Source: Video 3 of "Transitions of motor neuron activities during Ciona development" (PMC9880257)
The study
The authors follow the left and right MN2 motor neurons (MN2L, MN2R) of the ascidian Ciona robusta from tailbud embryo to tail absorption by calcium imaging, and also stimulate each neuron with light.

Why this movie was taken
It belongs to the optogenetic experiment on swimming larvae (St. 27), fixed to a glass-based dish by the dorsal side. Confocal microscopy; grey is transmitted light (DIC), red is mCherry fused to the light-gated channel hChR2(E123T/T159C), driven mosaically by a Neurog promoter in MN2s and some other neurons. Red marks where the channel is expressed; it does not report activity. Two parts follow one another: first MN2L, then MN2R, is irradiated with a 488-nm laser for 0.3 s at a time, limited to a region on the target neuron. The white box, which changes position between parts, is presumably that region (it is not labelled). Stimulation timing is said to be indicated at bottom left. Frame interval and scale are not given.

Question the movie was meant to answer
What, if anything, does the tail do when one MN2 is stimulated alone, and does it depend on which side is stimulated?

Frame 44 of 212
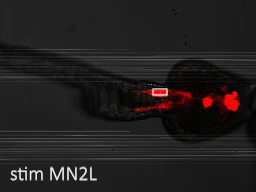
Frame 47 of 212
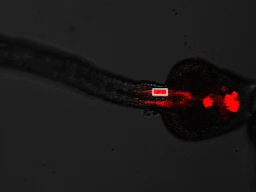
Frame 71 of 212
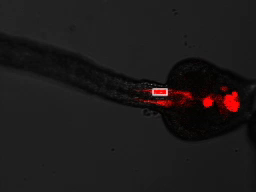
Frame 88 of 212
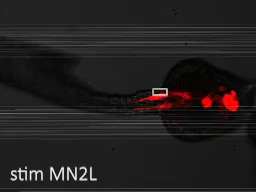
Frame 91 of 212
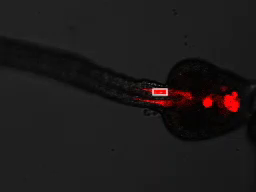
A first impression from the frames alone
Each light burst may trigger its own flick, so the graded responses could be one stereotyped twitch sampled at different phases. Seen: bands recur at a regular spacing, about 0.4 of a scan, so several bursts fall within one bend. The largest base displacements (44, 88, 196) appear in lines scanned after one band ended and before or around the start of the next. In 44 and 88 the tail outline breaks abruptly close to the end of a band. In 88 the distal tail above the break lies closer to rest than the base below it. In 150 the base was scanned during a band and shows little deflection. Inference: muscle may contract and partly relax after each burst. The weak, counter-swing-free or 'missed-peak' responses (67-68, 166, 181-183) would then be phase sampling, not real variation in strength. The alternative is one smooth bend lasting the whole train, distorted by the scan.

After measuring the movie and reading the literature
One light stimulus can make repeated tail flicks
Each marked light stimulus to one motor neuron of this sea-squirt larva is really five short light bursts, and in two of eight stimuli the tail can be seen resting between two separate flicks, although other bursts gave a weak flick or none and most bursts were not imaged at a useful moment.

What could not be tested comes first: nobody varied the burst rate here, no fast camera ran, and the other two movies contain no photostimulation. The cause of the timing is therefore inference.

The paper treats each stimulus as one 0.3-s pulse with one answer. In a laser-scanning image every row is a different moment, and stray-light bands mark when the blue laser was on. All 8 of 8 complete trains contain five bands, 82 rows apart in a 203-row scan. The first reader's description holds.

I matched each row of the tail to its resting position. In 2 of 8 trains, both for the left neuron, the tail is seen at rest between two bends. In train 43 it returns to rest, bends again 38 rows after the third burst began, rests, and bends about 46 rows after the fifth. In train 87 it bends 33 rows after the first burst, rests, and bends 33 rows after the third. The sharp breaks in frames 44 and 88 are these onsets caught mid-scan. One sustained bend is excluded for these two trains, and remains possible in each of the other six.

Pooled over trains, outward movement follows bursts by 31-72 rows (p=0.0005). This survives dropping any train (p up to 0.006) and swapping onsets between trains (p=0.002). It is only suggestive for each side alone (0.054), and the best period is broad, 82-88 rows.

The claim that all flicks are one stereotyped twitch fails. Only 17 of 40 bursts were scanned at a useful moment: 8 gave clear displacement, 3 weak or uncertain, 6 none. Early bursts gave 7 of 9, late bursts 1 of 8, a split chosen after seeing the data. Frame 67, however, really is a sampling effect: its base was scanned in a trough. Desensitisation, synaptic depression or fatigue could explain late failures; none was tested. One flick for every burst is not shown either, since no train has all five bursts readable.

The main rival is a one-sided rhythm started by the light. Ciona larvae beat one side at about 12 Hz and can flick unilaterally in series, close to the burst rate if 0.3 s is the whole train. Missing late flicks argue against it; most trains were not imaged soon enough after their end to exclude a brief after-discharge.

Light-paced contraction through motor-neuron opsins is known in Drosophila. What is left as new is modest: in this larva, 'one stimulus' is five bursts, and it can hold several flicks of unequal size that the paper's scoring does not separate.

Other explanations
(1) One smooth bend per train sheared by scanning. Against: rest between bends in trains 43 and 87. For: the other 6 of 8 trains show no such rest in the sampled rows. Likelihood 0.04 for trains 43 and 87; open for each of the other six.
(2) The light starts an intrinsic one-sided rhythm of similar rate. For: tethered Ciona larvae beat one side at about 12 Hz and can make unilateral flick series (PMC2822779); the source's Figure 5C shows spontaneous series of right flicks; if 0.3 s is the whole train, bursts run near 14.6 Hz (inference); best pooled period is broad, 82-88. Against: missing flicks late in trains; no movement in frames sampled after the train. But after t=440 only train 87 was sampled before t=508, so a short after-discharge is not excluded in the other seven. Likelihood 0.3.
(3) Stray light corrupting the outline. Against: largest motions lie outside bands, the red axons move too, quiet frames are flat. Likelihood 0.02.
(4) All weak responses are phase sampling. Against: 6 of 17 readable bursts empty at the responsive phase. For: frame 67. Likelihood 0.05.
(5) Later bursts fail through channel desensitisation, synaptic depression or fatigue. For: clear displacement after 7 of 9 readable early bursts (1-3) and 1 of 8 late bursts (4-5). Against: train 43 gives a full flick after burst 5 and train 180 none readable even at burst 3. Post hoc and untested; likelihood 0.4.

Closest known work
Nearest: PMC9880257 (source, opened): same movie, reports ipsilateral contraction per stimulus; new here is only that a stimulus is five bursts and that some stimuli contain separate flicks of unequal size. PMC2822779 (passages opened): one-sided tail activity about 12 Hz in tethered Ciona larvae and unilateral flick series with glycine receptors blocked; same rate range, but intrinsic, no light drive. PMC13183466 (passages opened): Drosophila larvae with opsin in motor neurons contract and relax with each light cycle; same principle, seconds-long cycles, many neurons. PMC7995545 (passages opened): 10-s continuous light gives about 21 Hz motor bursts in spinalised zebrafish, so light can start an intrinsic rhythm. PMC6499539 (keyword check only, a check, no match). Akahoshi et al. 2021, cited by the source, was not found by search. Searches 15, 16, 21-24, 31, 32 showed no paper on burst-timed flicks from one Ciona MN2; titles and openings only.

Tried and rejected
Edge detection of the outline: too noisy; replaced by row matching. First velocity script failed, rerun with a match cut-off of 0.85. Trains 78 and 85 dropped: bands stop after two. Side-by-side tests: L and R alone each p=0.054. Period scan: broad peak, 88 slightly above 82. Large single values in trains 165, 207 (burst 5) and 195 (burst 5) in a check are isolated mismatches near the tail base and were not counted as clear flicks. Absolute time from Figure 6: not resolvable. Earlier wording that no movement follows the last burst, and that opposite swings are absent, is narrowed: most trains were not sampled soon after the end, and signs in 149 and 195 are ambiguous.

